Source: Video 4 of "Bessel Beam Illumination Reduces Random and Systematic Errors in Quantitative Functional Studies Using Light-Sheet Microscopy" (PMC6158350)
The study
The authors image the brains of living zebrafish larvae by light-sheet microscopy, in which a thin sheet of light enters from the side. They compare two ways of making the sheet, a conventional Gaussian beam and a Bessel beam, and ask how each affects the recorded calcium signals.

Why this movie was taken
It is one step in mapping where brightness fluctuates over time. It shows a transverse plane of a 5 dpf elavl3:H2B-GCaMP6s larva (nuclear calcium sensor in all neurons), lit with the Bessel beam. For this analysis the anaesthetic tricaine was added to lower neuronal activity. Frames are not raw images: each pixel is the standard deviation of fluorescence over 5 successive raw frames (step 5; raw rate 44 Hz, so roughly 0.11 s per movie frame if played unaltered). Under the colour table, brighter should mean more variation, not simply more sensor. The light sheet runs horizontally; which side it enters from is not marked. Single panel, 51 frames, no clock or scale bar. Identification rests on file order; a matching Gaussian movie exists.

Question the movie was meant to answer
Where in this plane does fluorescence vary over short times, how strongly, and in what spatial pattern?

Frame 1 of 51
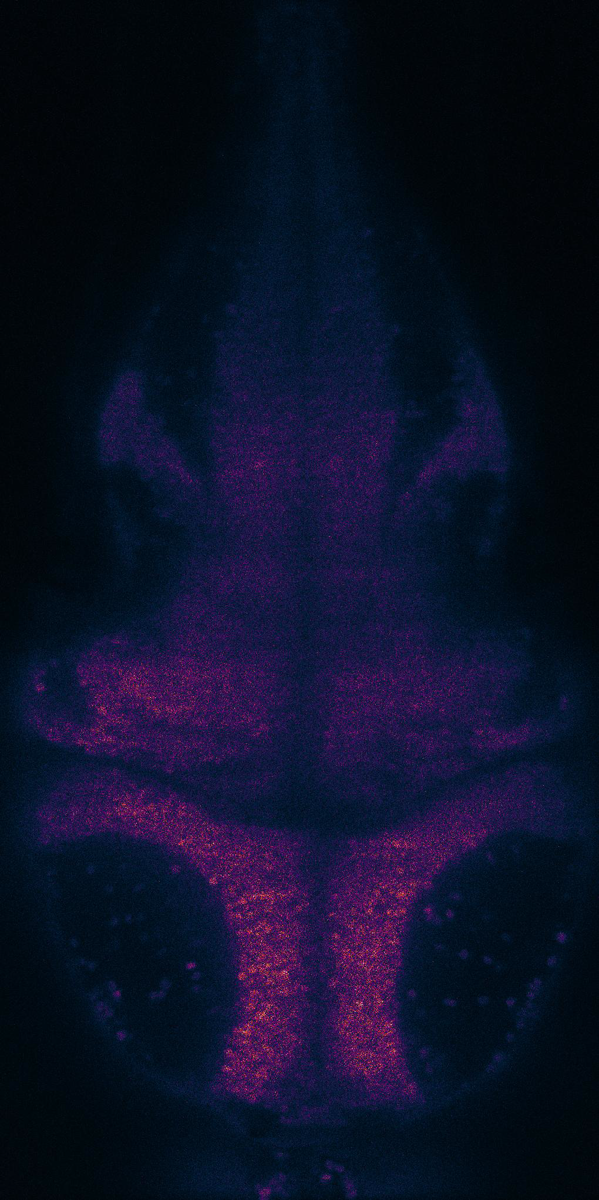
The midbrain and hindbrain of this larva are densely packed with neurons, each carrying GCaMP6s on its chromatin. Firing opens voltage-gated calcium channels, and calcium reaching the nucleus brightens the sensor, but nuclear signals are slow: a nuclear GCaMP3 took over a second to rise halfway and about two to fall halfway in cultured cells (PMC4244806). Tricaine blocks voltage-gated sodium channels, yet in 4-day larvae with this same sensor it quieted the forebrain and left the tectum mostly unaffected (PMC11458748), so silent tectal neurons cannot be assumed. The experiment asks what fluctuation remains, and whether some comes from light crossing living tissue, where moving blood cells can deflect the beam.

Variation is now strongest in the periventricular neurons of the paired optic tecta, flanking the midline, where cell bodies crowd together. The tectal neuropil beside them is dark because it is mostly axons and dendrites, with only scattered nuclei. Across the midbrain–hindbrain boundary, the cerebellar region varies more on one side, while the hindbrain is weaker and fades toward the spinal cord.

This pattern largely follows brightness. In the raw recording of the same plane, the map of variation tracks the square root of mean fluorescence, as photon noise would, and the more variable cerebellar side is simply the brighter one. Short streaks along the light-sheet axis hint at fluctuating illumination. Five raw frames span only about 0.11 s, so this single map cannot identify firing neurons.

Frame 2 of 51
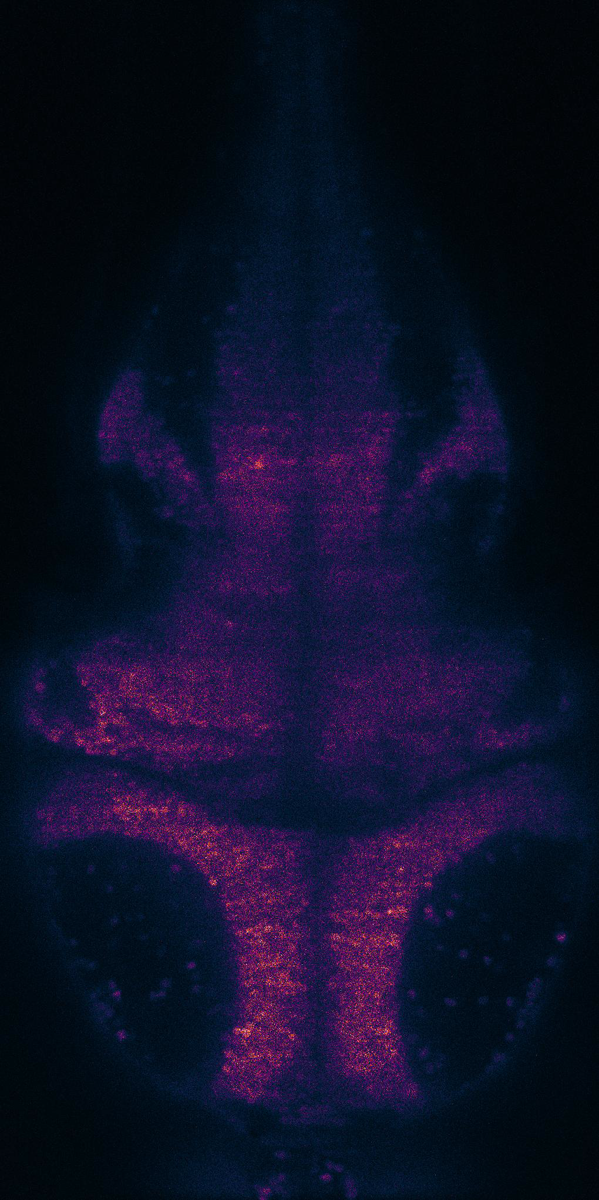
The hindbrain neurons dim together for a moment because less light reaches them, not because they fire. In the raw recording a dark band, roughly 5–10% deep, sweeps forward from the spinal cord through both halves of the hindbrain and the paired nuclear clusters beside it, probably cranial ganglia, and variation rises wherever it passes. Hindbrain circuits can be active on both sides at once, but a dimming that ignores the midline and anatomical borders is hard to explain by synapses. It spans the whole width of the head, much too wide for one blood cell, so its source probably lies outside the brain, in the bath or the microscope.

One small spot on one side of the hindbrain stands out, with a fainter partner at the same level across the midline. The spot drops by about 14% and largely recovers within 0.1 s, along with its row, so these are probably well-labelled nuclei under failing light rather than neurons with calcium transients. Finer streaks in the tectal cell layer suggest that illumination also flickers there, while the overall map still follows nuclear brightness.

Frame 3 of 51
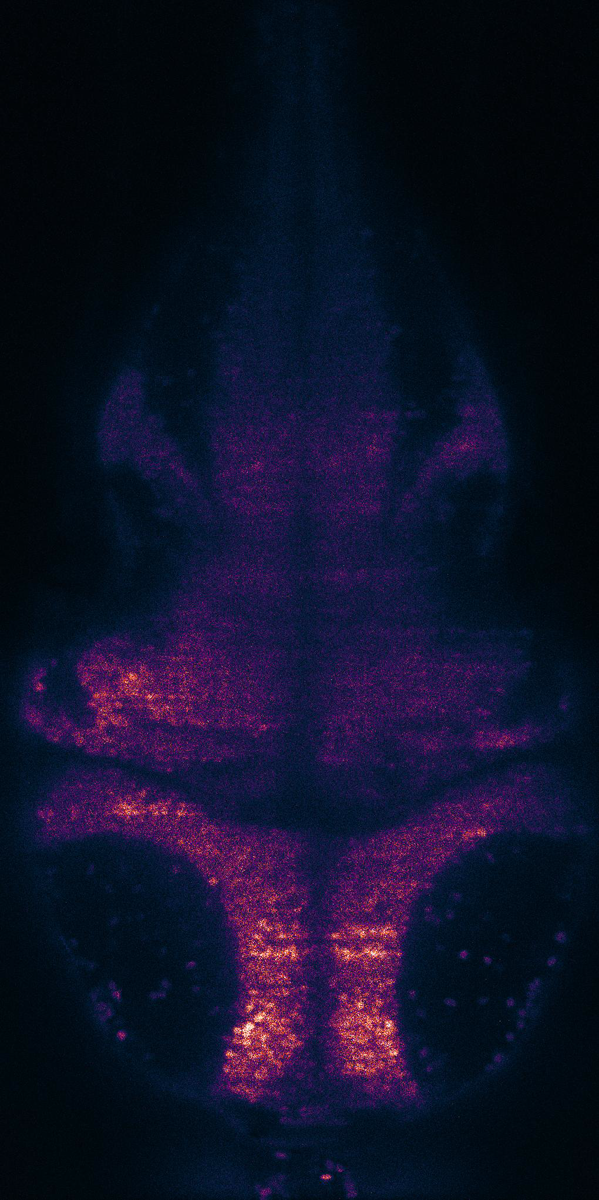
The dark band sweeps on: in about a tenth of a second it leaves the hindbrain and crosses the cerebellum, the posterolateral tectum and then the periventricular neurons of both tecta, dimming each by roughly 7–10%. Variation therefore rises in all of them, most in the anterior tecta and, farther back, on the usually stronger side. One dimming that reaches every region in order, at similar depth, suits a single shadow moving across the light sheet; neurons joining in a wave of firing would brighten, and slowly.

Within the tecta, two thinner bands, each roughly a nucleus or two thick, appear at matching levels on both sides of the midline. Such mirrored lines along the light-sheet axis also point to the light path. A faint slanted streak lies at the outer edge of one tectum at about this level, and in the raw recording it is a small body moving forward along that edge, probably a blood cell in a vessel. The brain itself shifts in this plane by no more than about one percent of a nucleus between raw frames, so tissue movement is an unlikely cause.

The hindbrain spot has faded along with its band.

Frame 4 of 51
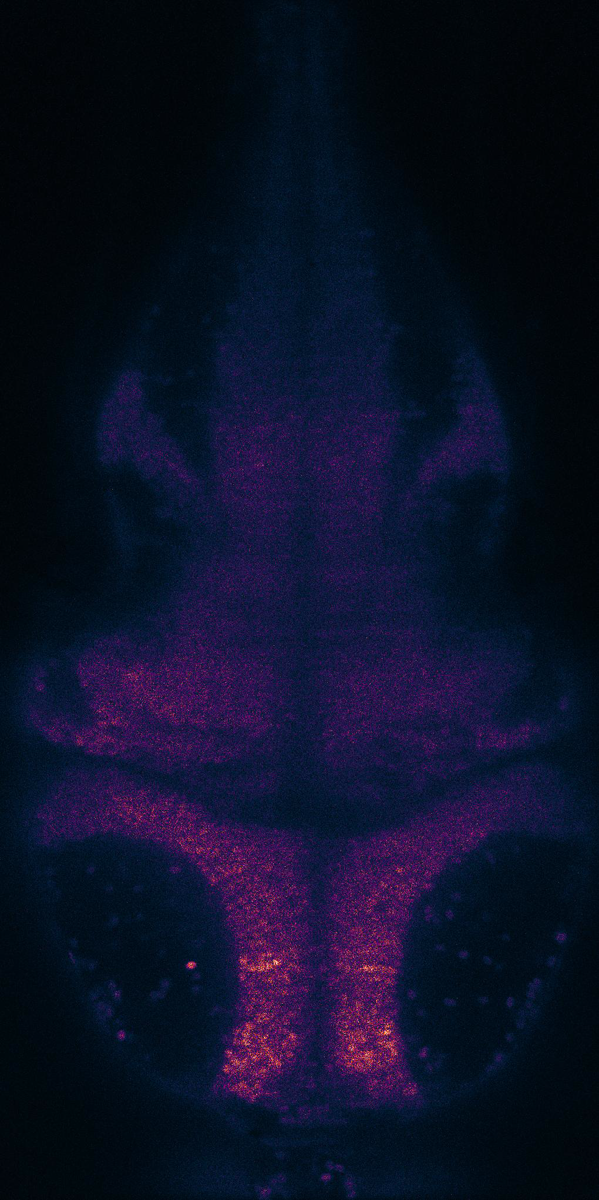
The dark band leaves through the front of the tecta, so the broad anterior patch dims, while a narrower disturbance persists. The paired bands in the periventricular neurons give way to one weaker band, a nucleus or two farther forward, at the same level in both tecta.

One neuron isolated in the tectal neuropil, probably an interneuron, now flares in line with that band. In the raw recording it brightens by more than 80% within about 0.1 s and has fallen back about 0.1 s later. Calcium might lift a nuclear sensor, but it should not clear that fast. The slanted streak has advanced along the outer edge of this neuron's tectum and is now almost level with it, so a passing blood cell probably redirected light onto the neuron. The periventricular rows at this level change by only a few percent, so the effect is concentrated on a narrow path near the neuron. With one passage, a coincidence remains possible.

Cerebellar variation also falls, most on its stronger side, now that the dark band has passed.

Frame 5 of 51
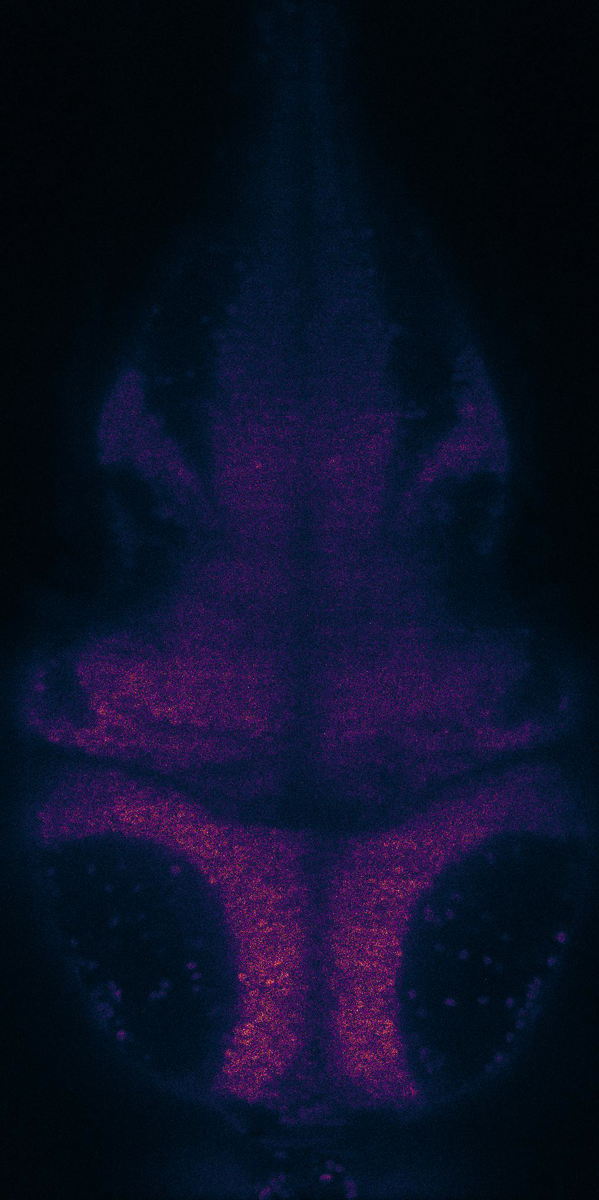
Both tecta settle: the matching bands in the periventricular neurons are gone, the anterior patches are weaker, and the lone neuropil neuron varies little. Standard deviation alone could not say that the neuron has recovered, because it also drops when a bright signal stops changing, but in the raw recording its brightness is back to its usual level. Everything ending within about a tenth of a second argues against nuclear calcium clearing. The streak at the tectum's outer edge is also fading as the moving body passes beyond the neuron's level.

A few nuclei just ahead of the former band remain elevated on one side, which could be the tail of the same passage and is too weak to call a new event. The cerebellum and hindbrain hold near their usual level. Elsewhere, variation again follows the packed, bright neuronal nuclei, as expected for photon noise, with fine streaks suggesting that illumination still flickers.

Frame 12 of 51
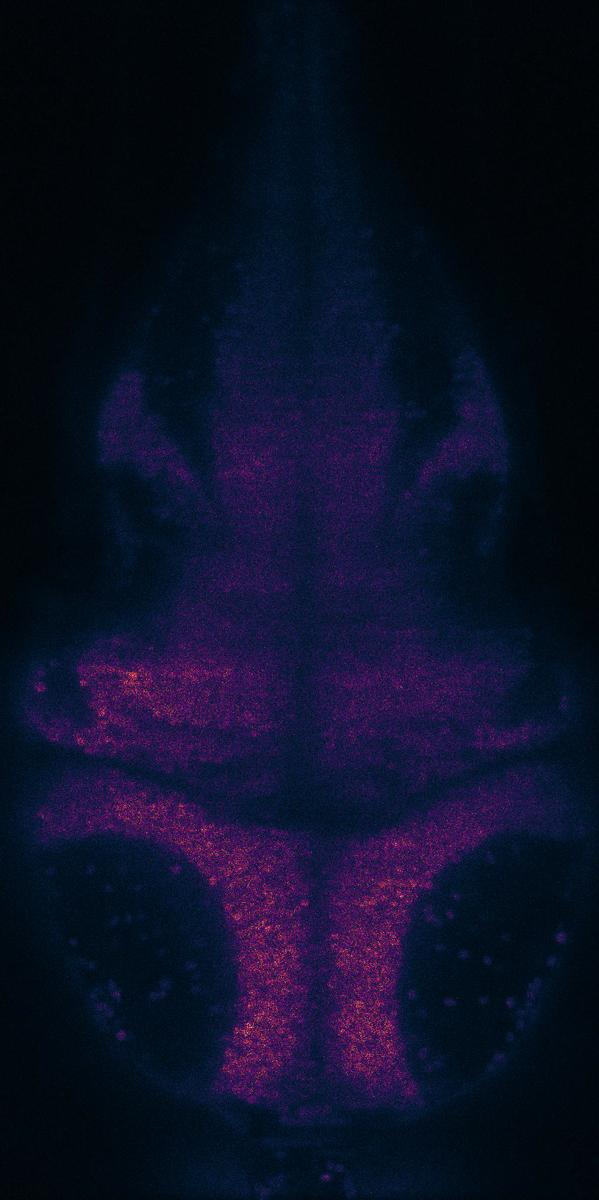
A second disturbance crosses the tecta, moving steadily forward. After brief patches among the periventricular neurons, a thin row of nuclei varies mainly in one tectum, and about a tenth of a second later a stronger band spans both tecta several nuclei farther forward. One map on, the same isolated neuropil neuron flares nearly in line with it, rising by about 70% and subsiding within roughly 0.1 s, too briefly for nuclear calcium.

In the raw recording the disturbance travels about eight nuclei in 0.3 s. A faint body moves forward along the outer edge of the isolated neuron's tectum at nearly the same levels, reaching the neuron's level as it flares. A repeat of the earlier passage makes a blood cell in a vessel the likely cause, although other cells above or below this plane could contribute.

Both tecta are now quieter, while a narrow streak of cerebellar nuclei rises on the usually stronger side only. The light may recover before the midline, or the opposite side may be too dim to show it; one map cannot decide.

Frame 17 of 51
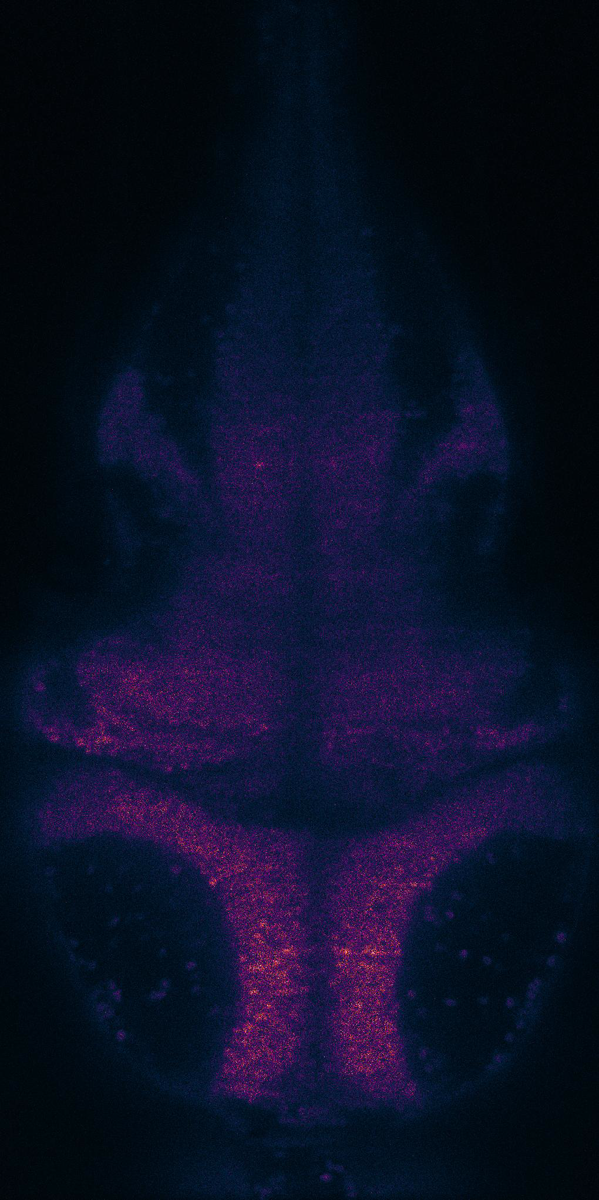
Disturbances keep returning to the tecta, each drifting forward. A thin band crosses the periventricular neurons of both tecta and faintly the midline between them, shifts forward by about a nucleus or two as the isolated neuropil neuron flares over two maps, then fades. About 0.4 s after it appeared, a band returns at nearly its starting level, strongest in one tectum. The hindbrain spot brightens as the first band appears and again as the second does, when a fainter partner shows across the midline.

During the neuron's flare no moving body is visible level with it at the tectum's outer edge, so a blood cell may have crossed the beam outside this plane. As the band returns, another faint body is advancing along that edge at about the same level. An interval of 0.4 s is near a larval heartbeat, about three per second in untreated 5–7 day larvae (PMC11413934), but two cycles cannot establish a rhythm, and single cells arriving irregularly would do as well.

Midway, the cerebellum and posterolateral tectum rise together, more on the stronger side, and fall again. In the raw recording the whole plane brightens by about 3% at that moment, so they share a change in the light rather than firing locally.

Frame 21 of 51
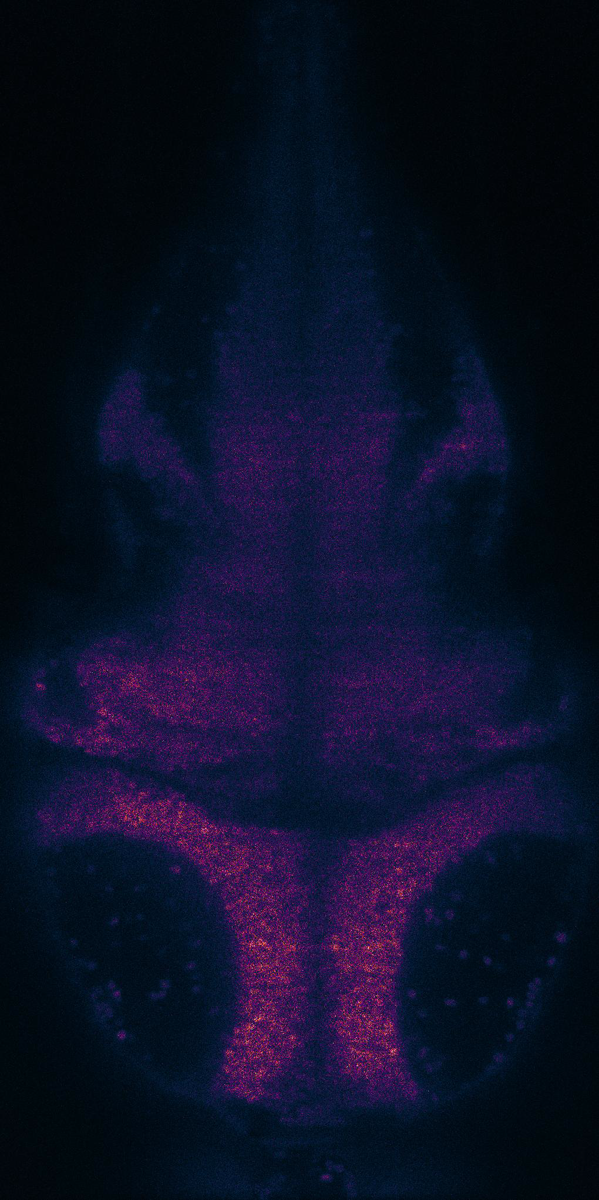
Another body passes the tecta, tightening the link to blood flow. The band across the periventricular neurons of both tecta moves forward by about a nucleus, and the isolated neuropil neuron flares in line with it just as a faint body on the outer edge of that tectum reaches its level. The neuron brightens by about two thirds for some 0.15 s in the raw recording; its rise fills one map and its fall the next, so it stands out in both. Stripes meanwhile spread over several nuclei, including near the band's starting level, so one cell does not account for everything and deflections probably overlap. All then vanish within about 0.1 s, and a weaker band returns about 0.45 s after the last began. Three loosely spaced returns still do not make a clock.

The hindbrain spot does not follow the tectal bands closely: it is faint when one returns, so it probably lies in a separately disturbed light path.

As the band returns, posterolateral tectal neurons vary more on one side. The whole plane brightens by about 2–3% in this map and those neurons by about 5%, so a shared change in the light explains them better than local firing.

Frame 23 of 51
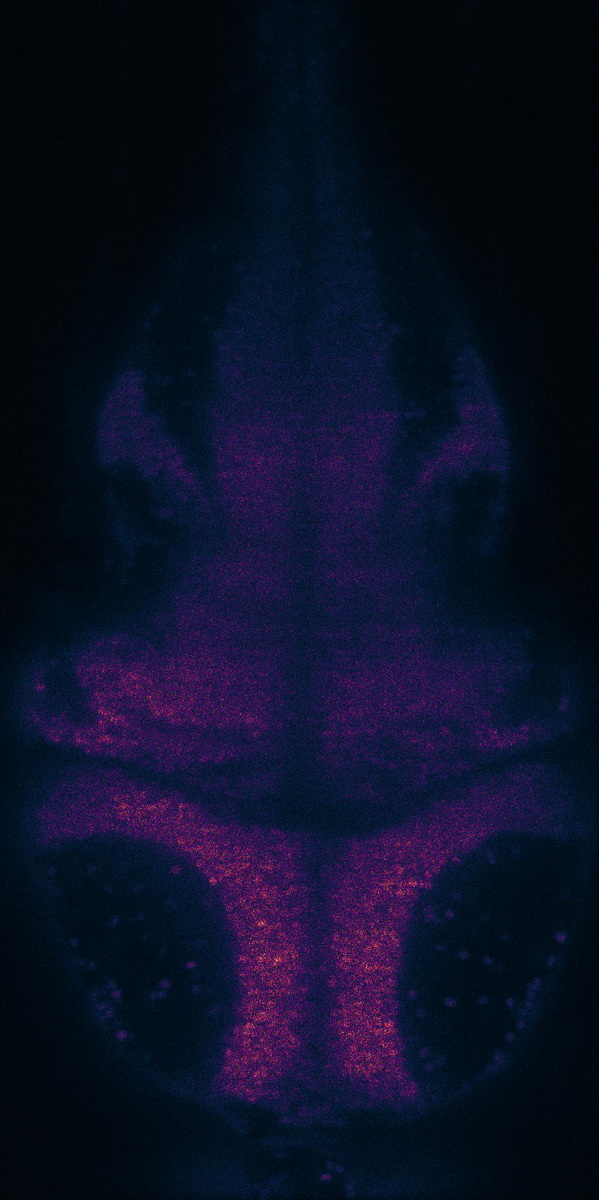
The returning disturbance passes through both tecta weakly. The band shared by their periventricular neurons breaks up within about 0.1 s. One map later the strongest remnant lies about a nucleus farther forward, mainly in one tectum, with a slightly brighter isolated neuropil neuron nearly in line. That repeats the earlier order of events faintly, as a smaller or differently placed blood cell might, but it adds little to the case for a heartbeat rhythm.

The posterolateral tectal neurons that varied more on one side fall back, then partly recover. Such quick reversals favour unsteady light over a slow nuclear calcium response, although standard deviation alone cannot exclude a change in firing.

On the opposite side, a short row of posterior tectal nuclei beside the neuropil now stands out along the light-sheet axis. Its shape suggests a local deflection, but some of these nuclei were already elevated, so strong labelling probably contributes. The cerebellum and hindbrain show only small flickers.

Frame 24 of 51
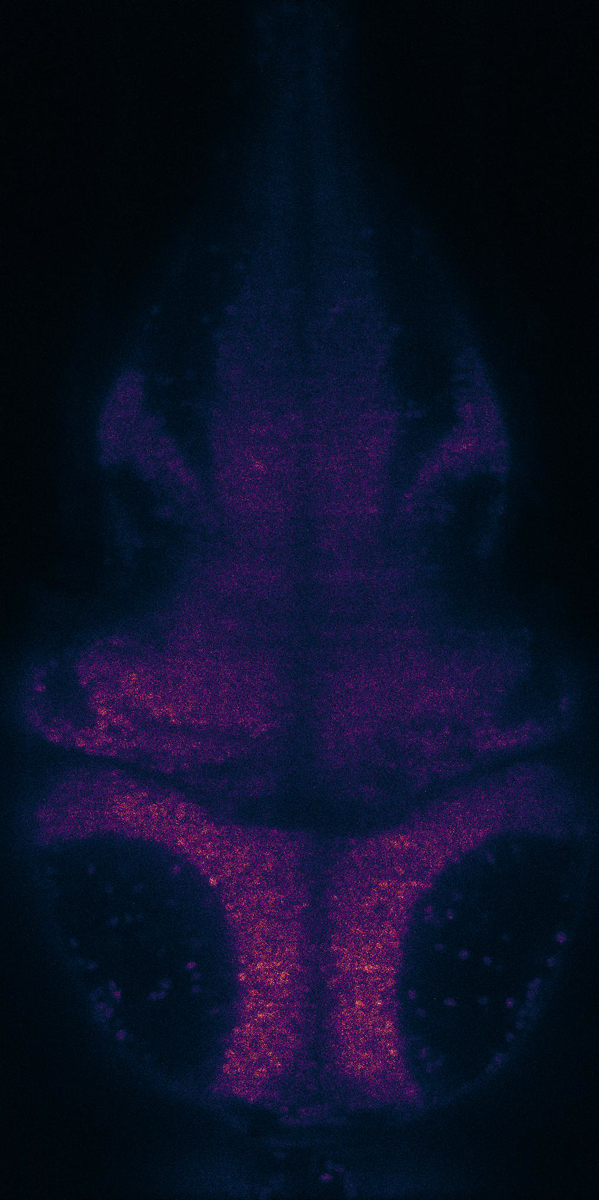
The disturbance lingers in the tecta and becomes more two-sided: a weak, broken band now crosses the periventricular neurons of both at the same level, less than a nucleus ahead of the remnant that was mainly in one tectum. The isolated neuropil neuron in line with it looks only modestly elevated, but in the raw recording it is some 30–45% brighter than usual; because it changes slowly across these five raw frames, standard deviation understates it. A neuron and both tecta disturbed along one line favour one shared deflection of the light, probably by a passing blood cell, over separate calcium responses. The neuron's slower change here would fit a cell that moves slowly, though no body is visible at the tectum's outer edge this time.

The short row of posterior tectal nuclei weakens but persists. At almost the same level in the other tectum, one neuron bordering the neuropil varies more, which could mean a shared deflection. That neuron was already visible, however, and could instead be strongly labelled or active. Cerebellar and hindbrain changes remain within the usual flicker.

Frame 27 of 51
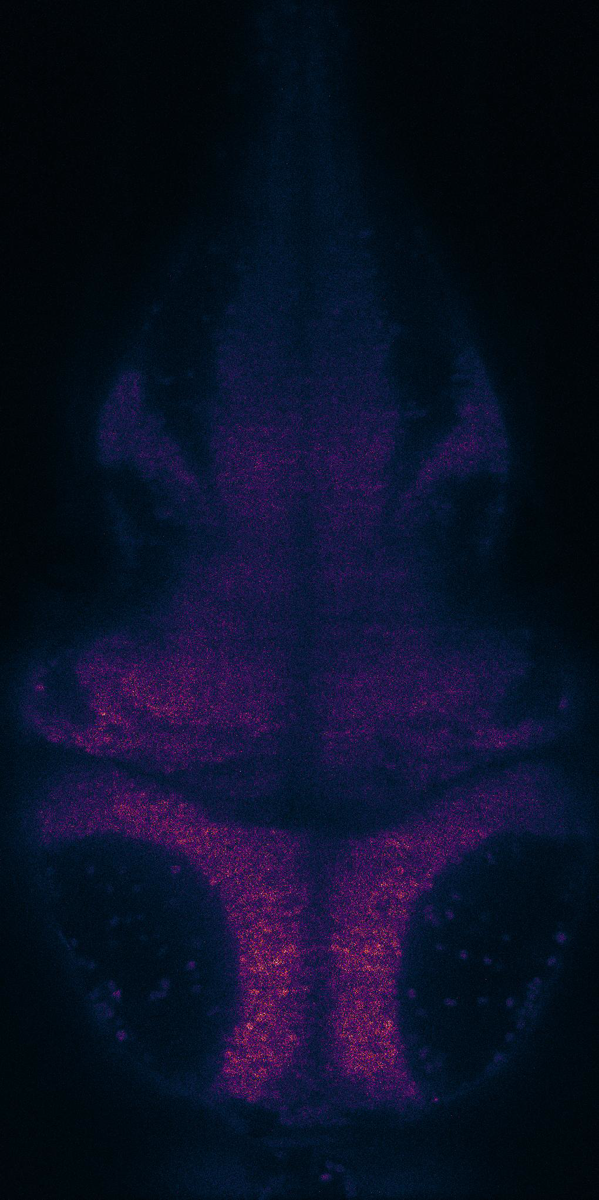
The hindbrain, cerebellum and tectum are disturbed briefly together, then quieten within about 0.1 s. In the raw recording they brighten at the same moment, by about 3–6%, and so does the spinal cord, recovering from a brief dip across the whole plane. One change in the delivered light therefore reaches them all; a blood cell, which disturbs only a narrow band, would not. Well-labelled cells report it most strongly: the hindbrain spot flares with a thin row of nuclei reaching its partner across the midline, and lateral cerebellar nuclei rise on the usually stronger side. The short row of posterior tectal nuclei sharpens on the opposite side, while the neuron at its level in the other tectum dims, so that row looks local.

Meanwhile the earlier tectal band fades and the isolated neuropil neuron returns to its usual brightness. A faint line now crosses the midline about a nucleus farther back, roughly 0.5 s after the last return. A faint slanted streak, another body moving forward along the tectum's outer edge, lies nearly level with it. It may be the next blood cell, but the line is too weak to say that the cell causes it.

